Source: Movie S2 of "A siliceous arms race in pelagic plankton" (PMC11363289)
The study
The authors keep adults of the marine calanoid copepod Temora longicornis for two weeks on either a dinoflagellate (Heterocapsa triquetra) or one of two silica-shelled diatoms (Coscinodiscus radiatus or Thalassiosira weissflogii). They then examine the copepods' mandible teeth by scanning electron microscopy and film how individual copepods handle single prey cells.

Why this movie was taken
It is one of three example recordings from the prey-handling experiment. A single T. longicornis, glued to a human hair so that it stays in view, is offered cells of the diatom C. radiatus, grown in high light (thin-shelled) or low light (thick-shelled). The caption does not say which type of cell is used here or what this copepod had eaten before. Single panel, high-speed greyscale video, no fluorescent marker or dye mentioned; 101 frames, played back 7 times slower than real time. No clock is printed and the recording frame rate is not given here. Scale bar 0.2 mm.

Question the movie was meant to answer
How does the copepod respond to a diatom cell that comes within its reach, and what becomes of the cell?

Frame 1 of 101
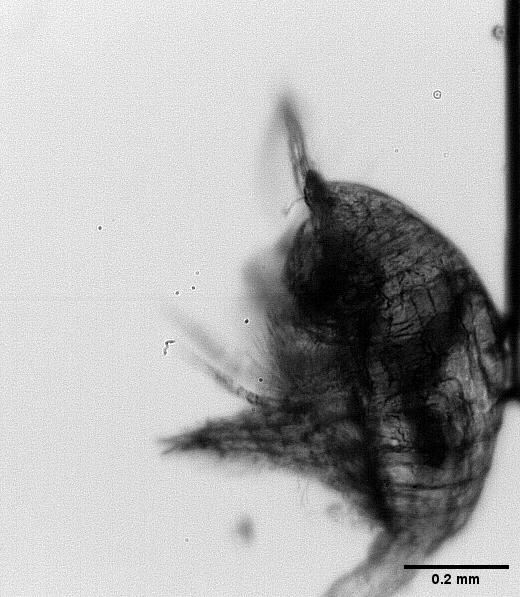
The system is a predator and its armoured prey. *Temora longicornis* feeds with paired head appendages. In calanoids like this one, the second antennae, mandibular palps, maxillules and maxillipeds beat to draw a feeding current past the body. Setae on the antennules and mouthparts sense an approaching cell, by touch or by chemical or fluid cues, and the setose maxillae help bring it to the mouth. There the mandibles, whose teeth are capped with silica, must crack the diatom's silica frustule. The experiment probes whether a captured *C. radiatus* is eaten or rejected, a decision that may depend on shell thickness and tooth condition.

The copepod is seen from the side, held by its back to the hair, so its ventral feeding side faces open water. An antennule extends from the head, fine setae fan out around the mouth, and the swimming legs are probably the tapered bundle held together behind the mouthparts. The animal appears to be between captures: no recognisable diatom lies among the setae. The small specks are only about 10 µm or less, probably too small to be *C. radiatus*; a larger blurred body behind the legs cannot be identified. Smeared appendages near the head suggest beating, though defocus could look the same. The mandible teeth are hidden within the opaque head.

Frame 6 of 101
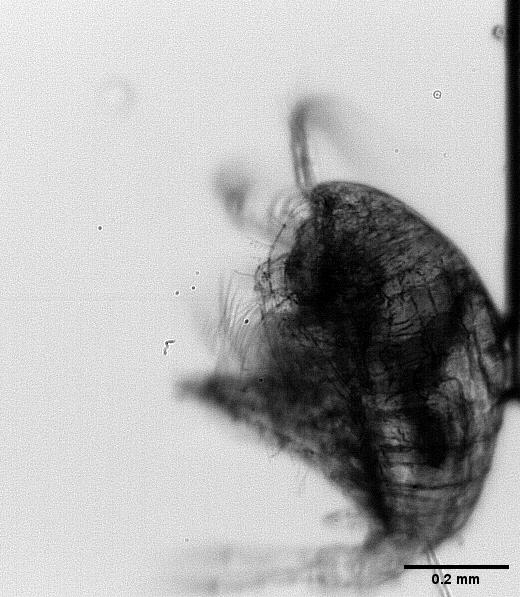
The copepod runs a feeding current that brings in a probable *C. radiatus*, then abruptly changes posture. The mouthpart appendages rise and fall repeatedly through frame 5, confirming the beating suspected earlier. A faint ring enters ahead of the head and comes steadily closer at about 50–60 µm per frame, while the blurred body behind the legs is carried tailward, as expected if the beating moves the water. The ring narrows from about 105 µm in frames 2–3 to about 70 µm in frame 6, so the current is probably also carrying the cell toward the focal plane and its true size is smaller. The tiny specks stay fixed throughout, so they are probably on the chamber or optics rather than suspended particles.

Between frames 5 and 6 the swimming legs swing headward by about 0.1 mm, the urosome (tail) flexes ventrally, the visible antennule folds back, and mouthpart setae spread. This may be a sensory response to the cell, perhaps through fluid or touch cues at an out-of-focus part of the antennule. A spontaneous repositioning or aborted escape is also possible. The cell remains clear of the mouthparts in this view, so capture has not been shown.

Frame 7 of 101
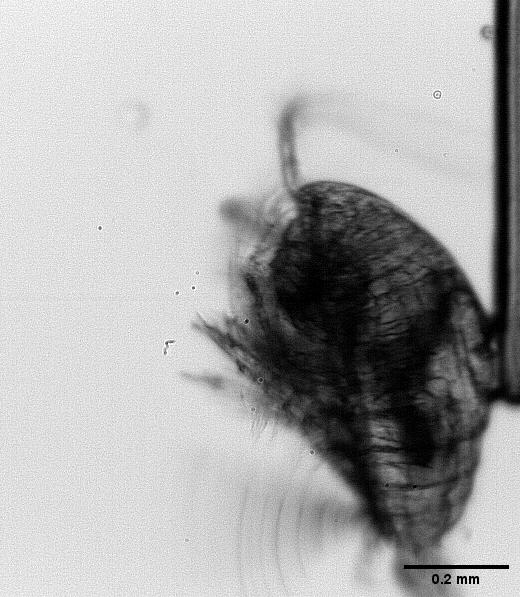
The tethered copepod delivers a swimming-leg power stroke, so the posture in frame 6 now looks like the preparation for a jump rather than an aborted escape. At least one rear leg appears to have swept tailward, its long setae fanned into curved, paddle-like rows, while two tapered appendages, probably more anterior legs, still point ventrally. That staggering fits the rear-to-front leg sequence known from calanoid jumps. The urosome has swung from its ventral flexion back toward the body axis, the antennule trails farther rearward, and the spread mouthpart setae have drawn together, which in a free animal would reduce drag. Body and hair shift together by about 25 µm toward the ventral side, suggesting the thrust is bending the tether.

The probable diatom moves only about 60 µm, still toward the head, and remains clear of the mouthparts. The kick may be an escape from its approach, but a spontaneous or repositioning jump remains possible. Neither capture nor rejection is shown.

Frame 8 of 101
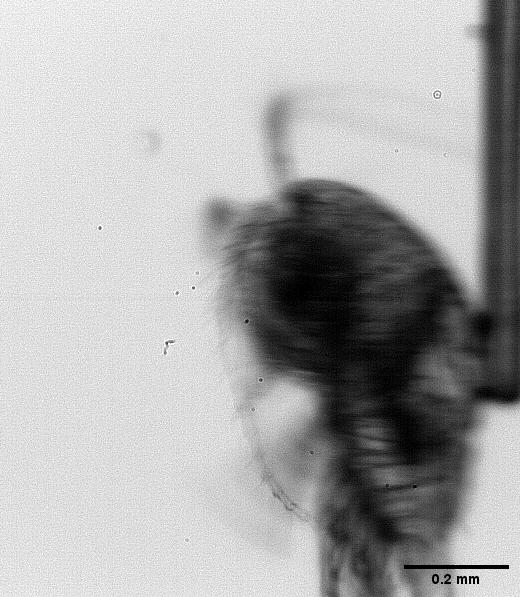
The copepod completes the power stroke. The legs that still pointed ventrally in frame 7 have swept tailward and now lie mostly along the rear of the body beside the urosome, leaving open water behind the mouthparts. This supports the rear-to-front sequence, with the whole limb set now near the end of its stroke. The hair and body move about another 20 µm ventrally and blur while the fixed specks stay sharp, so the thrust is still loading the tether, though some blur may be defocus. A slender, setose strand now trails tailward from the mouthpart region, probably a feeding appendage or its long setae swept back by the stroke or its flow.

The probable diatom moves about another 55 µm, mainly tailward and slightly toward the body, much as fast as before, and is now roughly 0.15 mm from the nearest blurred appendage. The jump has therefore not driven it off; residual feeding flow or water drawn in by the kick could be carrying it. No contact is visible.

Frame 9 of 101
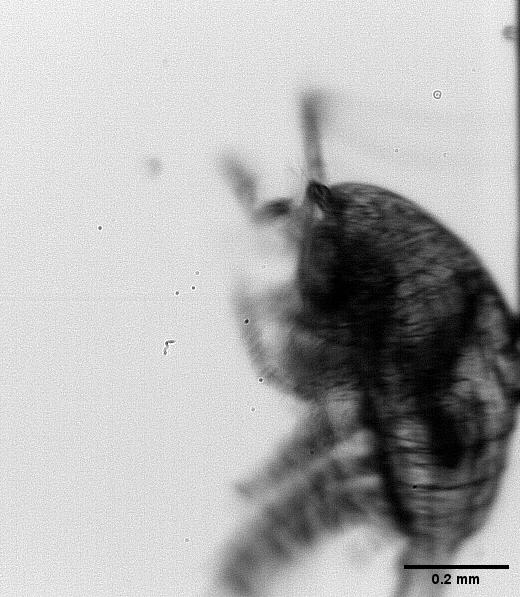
The copepod moves from power stroke to recovery. The swimming legs that lay along the rear body have swung back ventrally, mostly as one broad bundle, with a slimmer limb ahead of them that could be a maxilliped or the first leg. Calanoid legs typically return together in this way, which limits backward drag and readies them for another kick. The hair and body shift about 65–70 µm dorsally, more than the roughly 50 µm shift in the opposite direction during the kick. Elastic recoil of the tether, perhaps helped by reaction to the returning legs, would explain this.

The feeding appendages also open: a probable second antenna reaches forward and ventrally, while the setose strand no longer trails tailward. This could restart the feeding current or precede another jump. The antennule's faint distal part still appears folded back.

The probable diatom now moves about 45–50 µm tailward, beside the head, consistent with flow from the limbs. It remains about 0.12–0.14 mm from the nearest appendage, so it has been neither captured nor rejected.

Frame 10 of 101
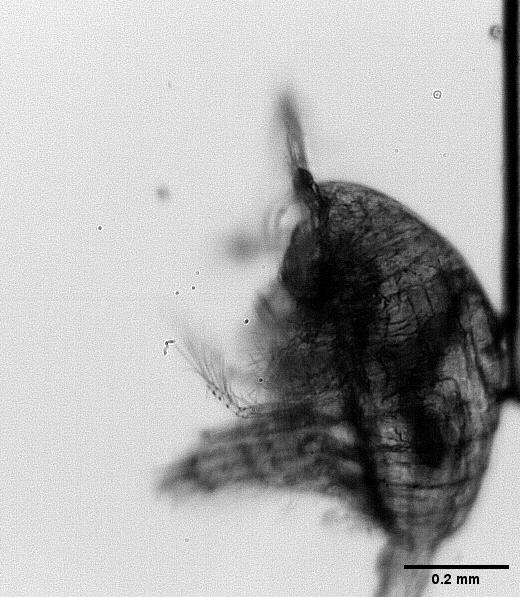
The copepod's legs keep returning and its feeding limbs come back into play. The swimming legs swing further headward as a compact bundle, now almost perpendicular to the body, which could be either rest or readiness for another kick. Body and hair rebound ventrally by about 30 µm, as expected of an elastic tether settling after the thrust.

Just ahead of the legs, a slender jointed limb, probably a maxilliped, bends headward and spreads long setae. That arrangement could help retain or sense particles, but no cell lies in it. The probable second antenna has swept back toward the head, consistent with a feeding beat.

The probable diatom moves another 50–55 µm, mainly tailward and slightly toward the body; a tiny particle ahead of it drifts a similar way, supporting transport by flow. It now looks no more than about 30 µm across and much darker, so the earlier broad ring was a defocused image of a smaller body that the current has brought into the focal plane, and its identity is less certain. It remains untouched.

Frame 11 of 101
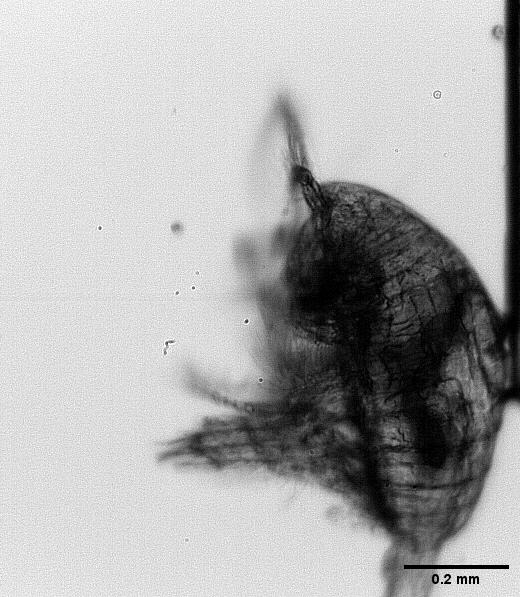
The copepod has resumed its feeding current, and the particle is now being drawn in faster. The probable diatom travels about 70 µm, mostly tailward alongside the head and slightly toward the body, compared with 50–55 µm in the last interval. The tiny particle farther out moves only about 50 µm the same way. Faster flow nearer the appendages would explain the difference. The kick has ended and the tether shifts only slightly, so beating feeding limbs probably now drive most of this transport.

A blurred curtain of setae now hangs tailward in front of the mouth, as if a feeding limb has swept back. The probable maxilliped has straightened away from the mouth, its setae smeared by movement or defocus, which widens the space the particle is approaching. The legs had not finished returning in frame 10, since the bundle's tip swings another 65–70 µm headward.

The particle is sharper and about 25 µm across, so its identity stays uncertain. It remains roughly 0.1 mm from the nearest limb, with no capture visible.

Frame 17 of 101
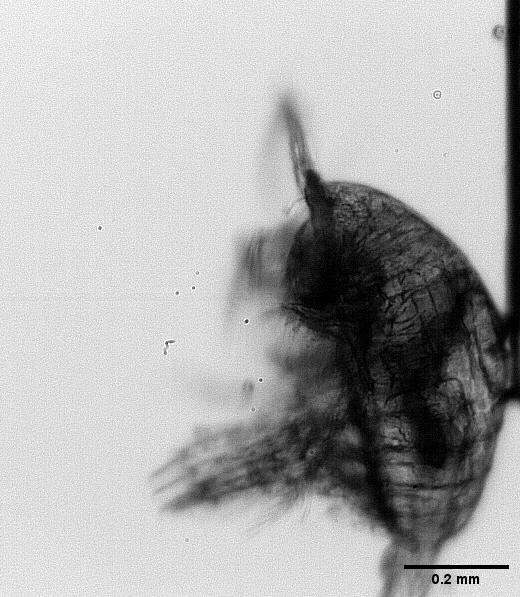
The copepod draws the particle into its feeding space and then appears to respond to it. At first its limbs keep a regular beat: the probable second antenna reaches forward in frames 12 and 15, with similar postures three frames apart. The particle travels tailward at an uneven 35–75 µm per frame, as pulsed flow from beating limbs would produce. It is about 20 µm across when sharpest, but in frame 15 it looks about 30 by 15 µm, as a tumbling diatom disc or drum seen nearly edge-on would, though blur could contribute.

The pattern breaks at frame 16. The particle moves about 100 µm and lies against the blurred probable maxilliped in this view, while long mouthpart setae fling outward. By frame 17 it has turned about 40 µm toward the body, and the swimming-leg bundle has splayed, its rear part swinging tailward. Widening this space could draw water and prey inward, probably a capture response triggered by touch or nearby flow. The leg movement could also begin another kick, though the body barely shifts.

The particle has not reached the mouth, so capture remains unproven.

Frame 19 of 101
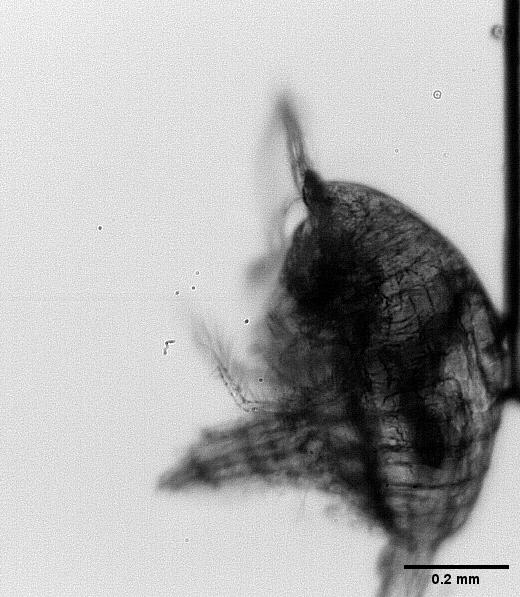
The copepod now appears to be enclosing the particle and bringing it toward its mouth. The probable maxilliped emerges beside the swimming legs in frame 18, then bends headward with its setae fanned by frame 19, screening the outer side of the feeding space. The feeding current had carried the particle tailward, but it reverses and travels about 40 µm headward in frame 18. In frame 19 a faint body, probably the same particle, lies another 35–40 µm headward and closer to the body, at the edge of the blurred mouthpart setae. Water displaced by the closing limbs could move it without any grip, as in captures by other calanoids.

The splayed legs gather into one bundle again and their tip swings about 70 µm headward, without a power stroke or strong pull on the tether. That weakens the alternative of a second kick. The probable second antenna still reaches forward and returns, so feeding beats continue. Secure grasp, ingestion or rejection is not yet visible.

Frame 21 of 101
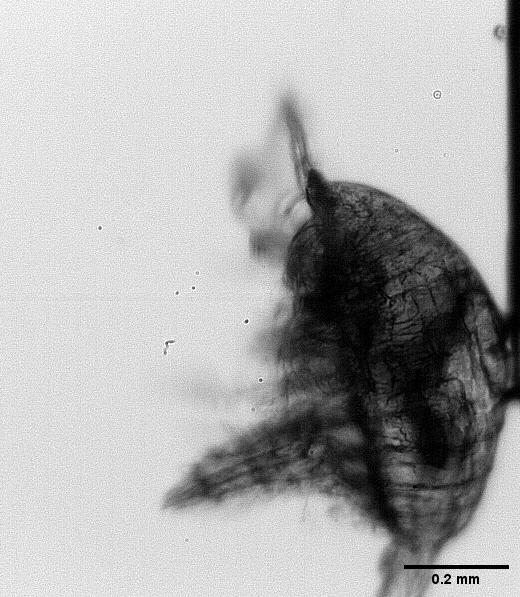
The copepod probably now has the particle among its mouthparts, and its feeding limbs are working around it. The faint body at the edge of the setae in frame 19 can no longer be picked out in frames 20 or 21, and nothing like it drifts away through the open water. Overlapping limbs or defocus could be hiding it, so handling is likely but ingestion is not shown.

The headward-bent maxilliped is no longer seen in frame 20, and a blurred band pointing ventrally suggests it has swung open again. Its closure was therefore brief, closer to a sweep than a sustained hold. Limbs near the head reach forward, exposing a sharp oblique edge behind the head's ventral bulge, either the rim of the labrum (upper lip) or the stem of a moving mouthpart. By frame 21 setose mouthparts cover that region again, as alternating limb strokes would do.

The swimming-leg bundle stays together while its tip eases about 35 µm tailward in frame 21. The tether barely moves, so this is repositioning rather than a kick.

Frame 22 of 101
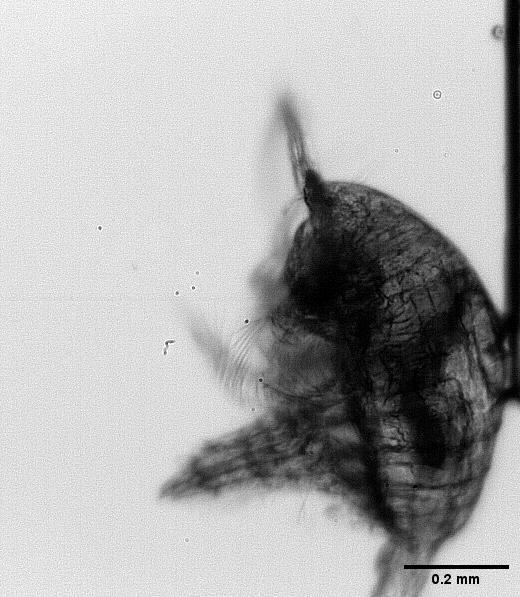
The copepod opens its feeding basket again, so the limbs are still sweeping around the mouth rather than clamped in a sustained hold. A row of long, curved setae now arches outward from the mouth region, with a blurred limb angled headward beyond it, possibly the maxilliped on another sweep. The setae sit roughly 10 µm apart, close enough to block a 20–25 µm particle, although fluid pushed by the limbs may do more of the moving than sieving does.

The limbs that reached forward beside the head have swept back against it, so the stroke cycle continues. A faint speck in open water also drifts about 55 µm tailward and toward the body, consistent with a continuing feeding current.

The space at the mouth is now less crowded, yet no distinct cell can be recognised there. The rounded, striated grey area within is overlapping mouthparts and setae, since the same shape was there in frame 16 while the particle was still outside. The particle may be at the mouth, hidden or lost, so the frame does not settle ingestion versus rejection. The swimming legs stay bundled and show no kick.

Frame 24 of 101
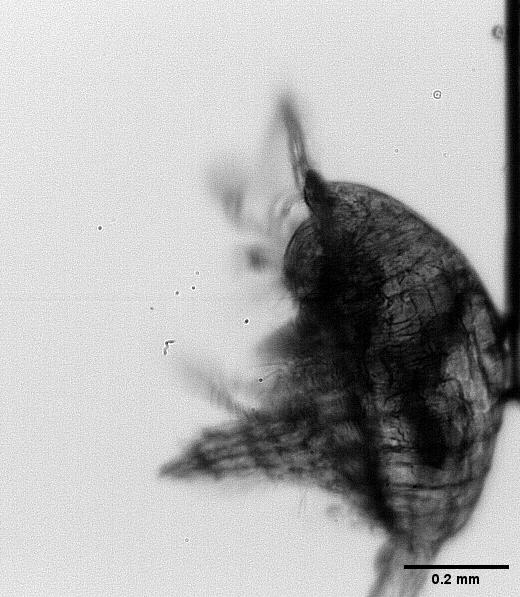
The copepod keeps its feeding limbs cycling, so any handling of the particle is happening within repeated sweeps rather than in a fixed grip. The probable maxilliped swings out perpendicular to the body in frame 23, then angles headward again with its setae spread in frame 24. The long setae arching outward in frame 22 draw back as a compact curtain, and a blunt, blurred fan then projects behind the head's ventral bulge. This open-and-close rhythm could press material toward the mouth while renewing the water around it.

Beside the head, the probable second antenna reaches forward again. A faint speck offshore drifts about 60 µm tailward into frame 23, supporting a continuing feeding current.

A dark, blurred body about 35 µm across lies just off the head in frame 24. It is a limb tip: a similar tip, sometimes clearly on a shaft, stood there at the same forward-reaching phase in frames 12, 15 and 18. The swimming legs ease headward while bundled, with no kick. Ingestion and rejection both remain open.

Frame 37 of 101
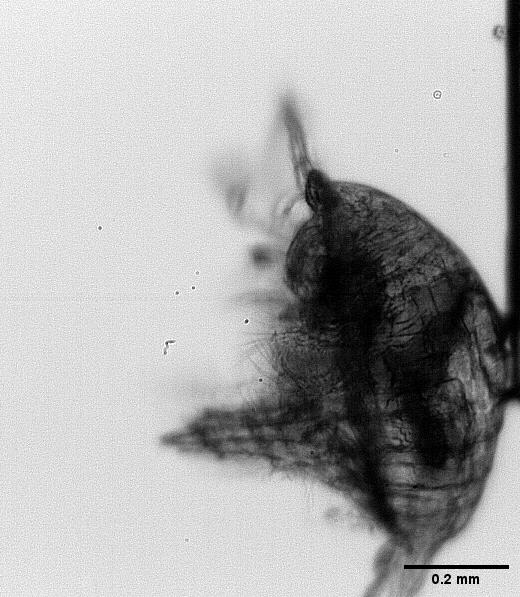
The copepod keeps its feeding limbs in a coordinated cycle, with no sign of a switch from handling to expulsion. The probable maxilliped swings headward with its setae fanned when the limbs beside the head are swept back (frames 28 and 35). It opens outward as those limbs reach forward (frames 26, 33 and 37). This largely alternating beat, about one cycle every 3.2 frames, would draw water in and then press it toward the mouth, as in the feeding currents of other calanoids.

In frame 33 the dark tip beside the head is sharp and sits on slender shafts, and in frame 37 it returns to nearly the same place, so it marks the phase of the limb stroke.

A rounded grey area about 0.1 mm across appears at the mouth in frames 28 and 31. It is too large to be the captured particle, which was only about 20–25 µm across, and a similar shape was there in frame 16 before the particle arrived. Curved, overlapping mouthparts and setae make it. The swimming legs, which had settled slightly tailward after the kick, tilt about 35 µm headward in frame 37 without kicking. Ingestion remains unproven, and no released cell is visible.

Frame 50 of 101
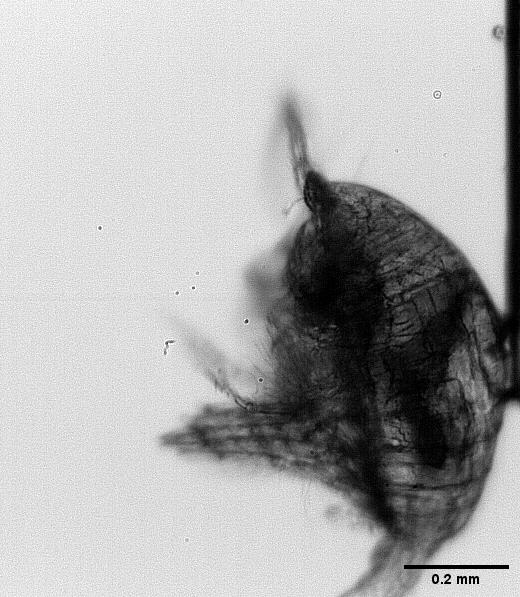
The copepod briefly breaks its feeding rhythm, then resumes it. In frames 38–40 the maxilliped stays folded headward with its setae fanned for longer than usual, and the swimming-leg bundle tilts a further 40 µm headward before dropping back by frame 41. The next full fold comes at frame 43, about five frames after the last instead of the usual three or so. This may be a moment of handling or a postural adjustment; the tether does not move and nothing is flung out, so it is not a kick or a visible expulsion. The antiphase beat then returns: the maxilliped folds at frames 43, 46 and 49–50 as the limbs beside the head sweep back, and opens as they reach forward (44, 48).

The current still draws particles in. A small elongated speck enters ahead of the head at about frame 43 and travels tailward and toward the body, covering roughly 0.17 mm between frames 46 and 48. By frame 49 it lies among the fanned setae of the maxilliped.

The mouthpart setae separate into distinct fans in frame 41 with no cell visible between them; the rounded grey area returns in other phases, as overlapping setae would. The tail goes on easing slowly back toward its ventrally flexed posture from before the kick. Neither ingestion nor release is visible.

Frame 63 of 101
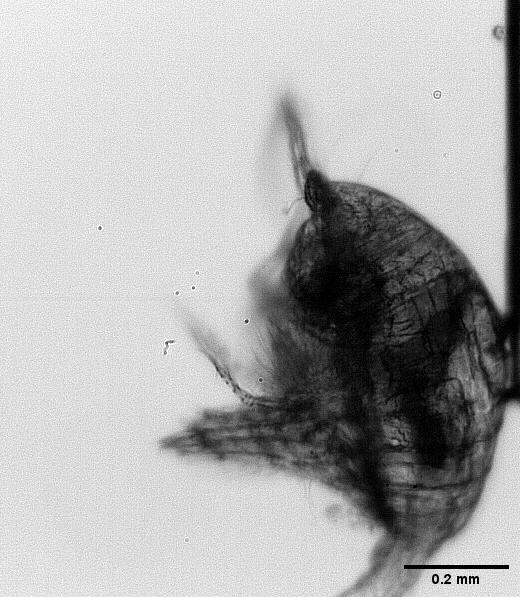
The copepod keeps its feeding limbs beating in antiphase but lets the small elongated speck pass. The speck lies beside the opened maxilliped in frame 51. A speck of the same size and shape emerges behind the swimming legs in frame 53 and leaves tailward at about 55–70 µm per frame through frame 57. The two are probably the same particle, carried through the feeding space and out with the current in about eight frames. It is therefore not likely to be a fragment of the earlier particle. It shows that material entering this space is not always retained, perhaps because the speck is small.

The antennule bends as the speck arrives. In frame 51 its end curls back, by frame 52 it looks much shortened, and by frame 54 it is extended again. The swimming-leg bundle dips roughly 25–30 µm tailward at the same time, then partly recovers. This could be a response to the speck or a spontaneous twitch; the tether barely moves and no kick is seen.

The maxilliped folds headward with its setae fanned at frames 56, 59 and 63, and swings out at frames 54, 58 and 61 while the limbs near the head reach forward. Setae still cover the mouth, leaving ingestion and rejection of the earlier particle unresolved.

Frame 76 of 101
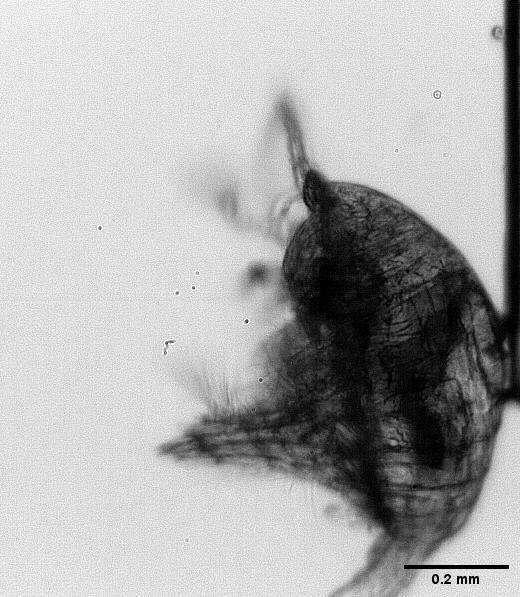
The copepod bends its antennule a second time without breaking its feeding rhythm, so this looks like a local sensory or postural movement and not the start of an escape. The antennule shortens in frame 65, has almost vanished in frame 66 with only fine bristles left at the front of the head, and is extended again by frames 68–69, as if it had swung out of the plane. Unlike at frame 6, the swimming legs stay bundled and the tether barely moves. The repeat after frame 52 suggests intermittent flicking. No particle is seen arriving this time, so the stimulus, if any, is not visible.

The feeding limbs keep their alternating beat: those beside the head reach forward at frames 65, 72 and 76, while the maxilliped folds headward at frames 66, 70 and 73–74. Two faint, defocused bodies enter from ahead of the head at frames 71 and 72 and drift tailward along the back; the faster covers nearly 80 µm per frame. Their paths start well ahead of the animal, so they are new arrivals bypassing the feeding space and not cells released from the mouth. No recognisable cell leaves the mouthparts, so the particle's fate remains unresolved.

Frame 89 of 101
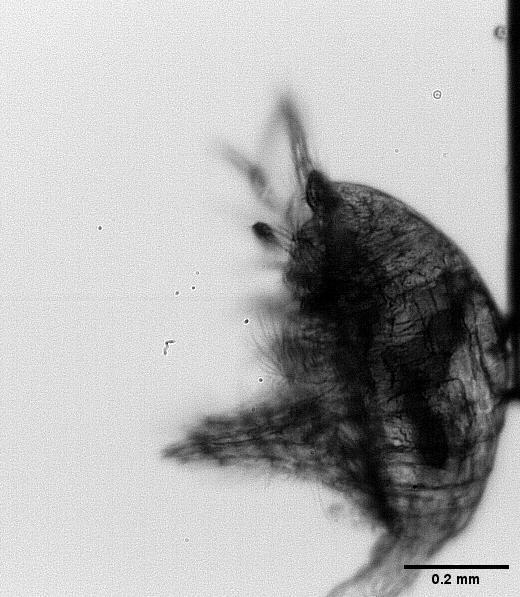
The copepod bends its antennule a third time while continuing to feed. It is already shortened in frame 78, and in frames 79–80 its shaft has almost vanished from view, leaving fine bristles at the front of the head. By frame 82 it is extended again, as if it had swung out of the plane and back. The bends now fall about 13–14 frames apart (near 52, 66 and 79–80), so they look more like a repeated grooming or postural movement than reactions to separate stimuli, although the cause is not visible. They are not a constant background rhythm, because the antennule stayed extended from the end of the kick to frame 50. The swimming legs stay bundled and the tether barely moves, again arguing against escape.

The feeding limbs keep their antiphase beat. The maxilliped folds headward with its setae fanned in frame 87 as the head limbs sweep back, then opens as they reach far forward in frame 89. The dark limb tip is then in focus on slender strands from the head. Setae still fill the space at the mouth, with no released cell visible, so the particle's fate remains unresolved.

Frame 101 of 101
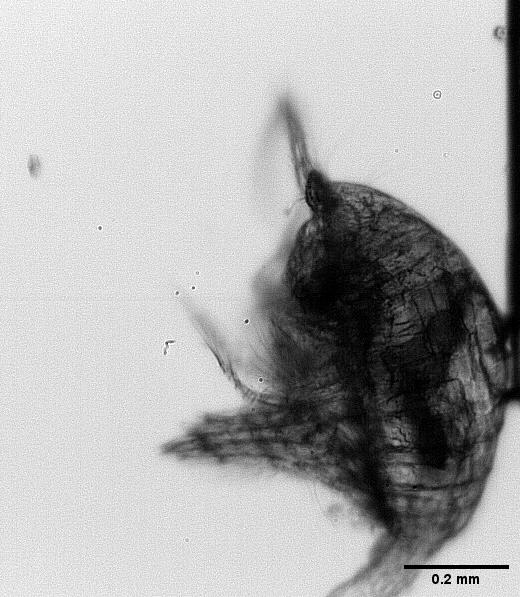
The copepod ends the movie still feeding, as its current brings in another possible prey cell. A tapered body about 35 by 20 µm crosses the ventral edge of the view in frames 99–100. By frame 101 it lies roughly 0.5 mm ventral to the head, after moving about 0.12 mm in one frame, tailward and toward the body. It is a new arrival from open water, not an ejected cell, and could be a *C. radiatus* disc seen obliquely.

The limb postures recur about every 3.5 frames (the maxilliped folds at 87, 91, 94, 97–98 and 101), a stable motor rhythm. A fourth antennule bend at frames 91–93 keeps the roughly 13-frame spacing, or about every fourth beat; coupling to the feeding rhythm is a guess.

The earlier particle was drawn in and probably handled, but neither crushing, swallowing nor rejection was visible in these frames. The authors' legend says that in this recording the copepod ingests a *C. radiatus* diatom. The absence of any visible released cell fits that outcome without showing it, since a cell leaving behind the body could be missed.

